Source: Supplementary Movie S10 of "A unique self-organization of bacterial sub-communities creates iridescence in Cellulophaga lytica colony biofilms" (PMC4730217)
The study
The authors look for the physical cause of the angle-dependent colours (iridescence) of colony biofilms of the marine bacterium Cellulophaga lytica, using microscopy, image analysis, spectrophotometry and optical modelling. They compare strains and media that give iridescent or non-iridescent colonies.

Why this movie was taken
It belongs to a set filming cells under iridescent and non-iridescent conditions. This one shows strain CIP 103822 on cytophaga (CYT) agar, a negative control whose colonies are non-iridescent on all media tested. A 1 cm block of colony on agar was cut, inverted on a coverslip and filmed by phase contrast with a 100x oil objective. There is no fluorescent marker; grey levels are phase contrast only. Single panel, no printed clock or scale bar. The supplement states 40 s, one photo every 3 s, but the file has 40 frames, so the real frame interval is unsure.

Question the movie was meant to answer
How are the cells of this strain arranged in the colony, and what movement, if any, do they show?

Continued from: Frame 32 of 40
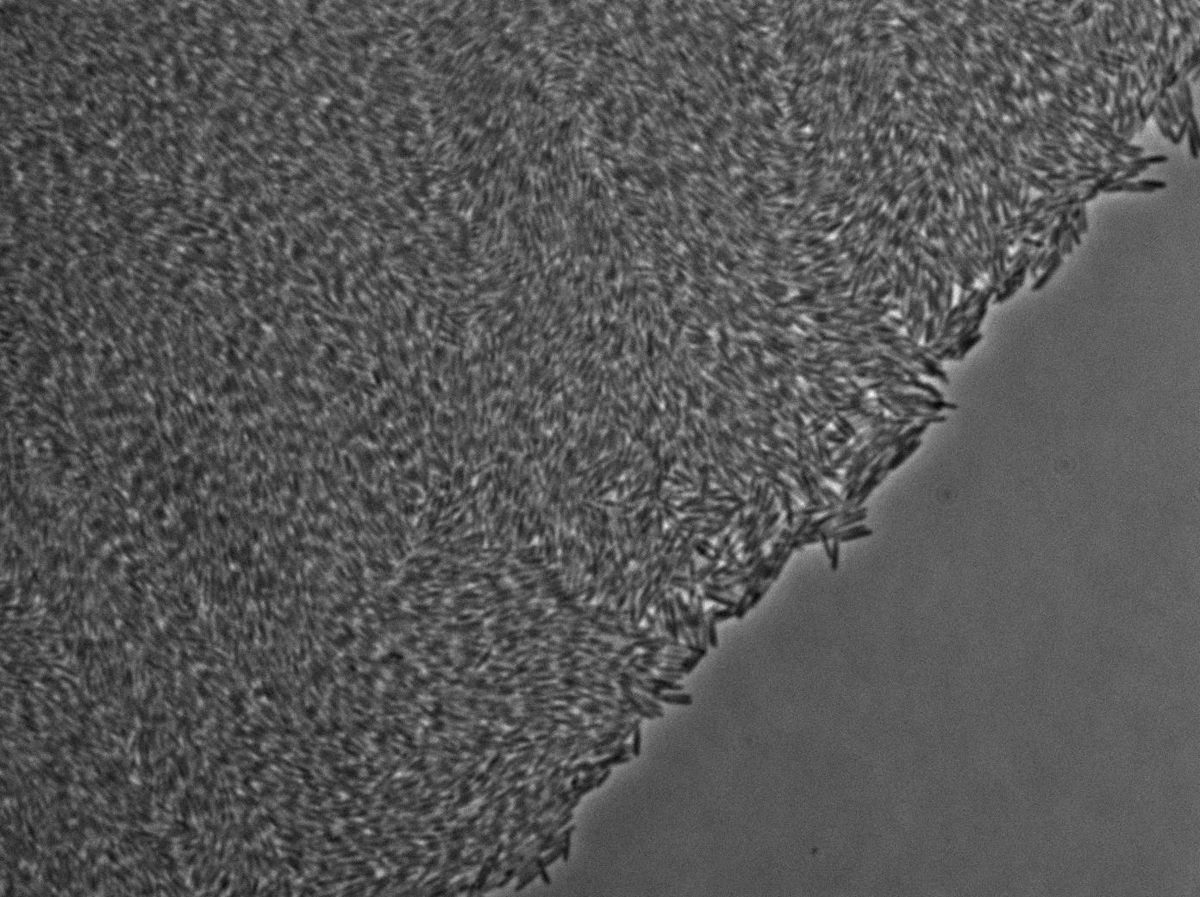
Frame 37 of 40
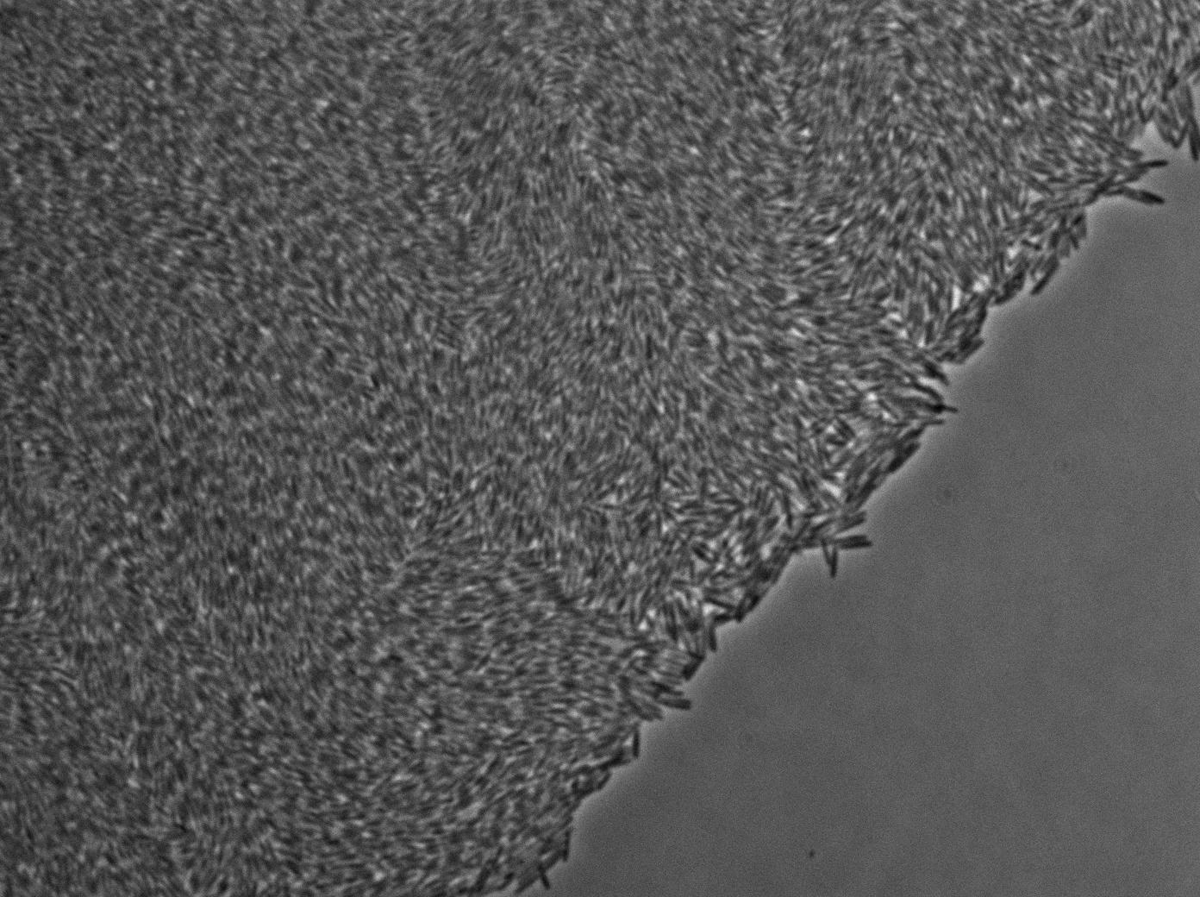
The colony body stays jammed, but two more small groups of free-ended rods at its margin swing back abruptly. At the far end of the visible edge, the lower of the two outward-pointing rods lay flat at first, then tilted away from its partner by about 10 degrees within one interval and crept a further 5 degrees. Its tip moved a little more than a rod width while the rod above barely turned. Later, in the last interval, the two side-by-side outward rods of the crossing group turned back together by about 15 degrees, widening the gap to the rods above them, while the downward crossing rod kept its angle.

Drift or uniform settling cannot explain single cells and pairs moving against still neighbours. All these rods stay attached at the base and none advances along its axis, so this is pivoting, not gliding. Both swings reverse a slow tilt built up over many earlier frames, as the rod of the pointed cluster did, and they come at different moments. That pattern fits strain released when a contact gives way; a weak adhesin-driven pivot remains possible. The patches behind are not reorganised.

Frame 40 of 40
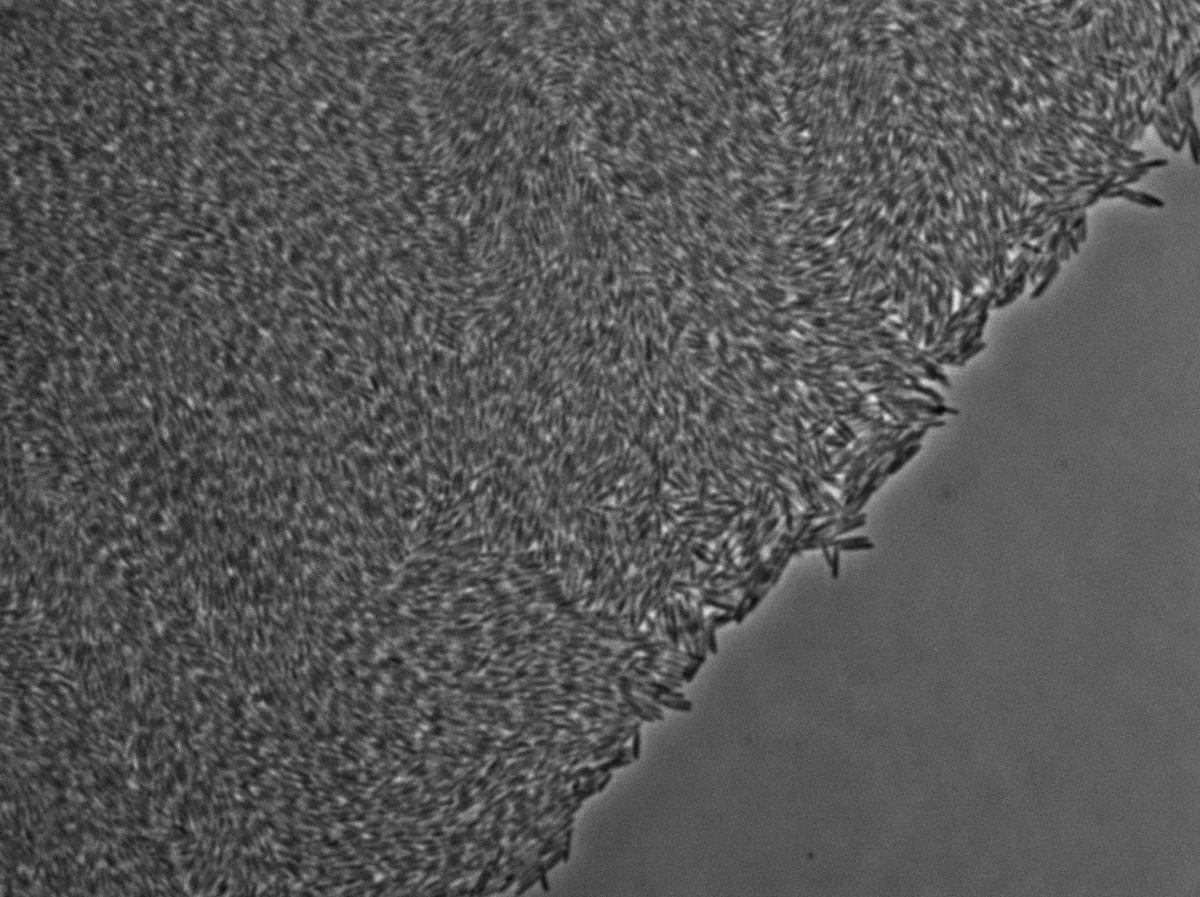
The colony ends the movie jammed, with only a faint continuation of one pivot. The lower of the two outward-pointing rods at the far end of the margin turns a degree or two further from its partner, and the crossing rods keep the gap they had opened. Such slow creep after a faster swing fits a cell relaxing against its remaining contacts, probably through matrix or a thin liquid film, better than a motor driving it, though a weak adhesin-driven pivot is not excluded.

Across 39 intervals, nominally 39 to 117 s, the sheet drifted as a body by about three rod widths, but no resolvable edge cell glided away or exchanged neighbours. Interior texture is preserved almost cell for cell. In the companion movie of the iridescent strain CECT 8139 on the same medium, most small regions lose their texture within ten frames as cells glide. Patches of similar size exist there too, so patchiness in the plane does not by itself explain the missing colour; the plain difference is movement. Blurred stacked cells hide any vertical order, and this movie alone cannot show whether lack of gliding causes the lack of colour.

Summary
*Cellulophaga lytica* CIP 103822 forms a dense, jammed sheet of rods. Neighbours align in small patches whose directions differ, and the patches keep their boundaries from frame 1 to frame 40 (nominally 39 to 117 s). Growth and mutual pushing probably set this pattern earlier; contacts, matrix or a thin liquid film probably hold it.

Almost nothing moved through frame 11. The whole field then shifted by a third to half of a rod width in one interval and drifted steadily afterwards, by about three rod widths in all, or roughly 1 µm if rods are 0.3 to 0.4 µm wide (PMC3111997). A slight darkening at the same moment suggests an unrecorded pause, so the frames may not be evenly spaced. Edge and interior moved together, which fits drift or settling of the agar block. The bare agar also slipped obliquely past the edge cells by about two and a half rod widths. Relative to neighbours, free-ended rods slowly tilted, and three small groups later swung back abruptly. No resolvable edge cell glided out or exchanged neighbours.

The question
The cells are packed closely as mostly flat rods with local alignment but no visible order shared across the colony; frame 1 shows this and frame 40 shows it preserved. Movement is limited to the shared drift and to pivots at the margin. I see no sustained gliding. Companion movies give the contrast: CECT 8139 on the same medium, iridescent, changes most of its fine texture within ten frames, whereas CECT 8139 on the non-iridescent sNA medium is as still as this colony. The iridescent cells glide in a similar preparation, so mounting alone does not stop this species. Earlier work also found no gliding cells and no spreading edges in CIP 103822 on this medium, although DSM 7489, listed as the same original isolate, glides moderately and is faintly iridescent (PMC3531331). That pattern suggests an altered or lost ability in this stock, but the movie cannot prove it. The iridescent colony has in-plane patches of similar size, so patchiness does not separate the two. Stacked, blurred cells hide vertical order, and whether immobility causes the missing colour stays open.

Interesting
First, several free-ended rods at separate places along the margin tilt slowly in the same sense from about frame 11, by roughly 10 to 25 degrees. Three groups then snap back one after another, between frames 26 and 27, 33 and 34, and 36 and 37. Strain building against sticky contacts and then slipping would explain this, perhaps driven by the moving film or agar; weak adhesin activity could too. I am confident of the movements, not the cause. Tracer beads, and killed or proton-gradient-blocked cells, would separate these.

Second, many rods lie along the boundary in bundles, an alignment that fades within about two rod lengths of the edge, while others jut out. Surface tension or pressure from growth may turn rods parallel to the edge. I am confident of the arrangement, not the cause. Filming growth on uncut agar, with varied surface wetness, would test it.

Third, small gaps behind the margin stay open throughout despite the crowd beside them. Adhesion or matrix may resist refilling, or inversion may have opened them. Persistence is clear; the cause is a guess. Matrix staining, enzyme treatment and imaging without inversion would help.

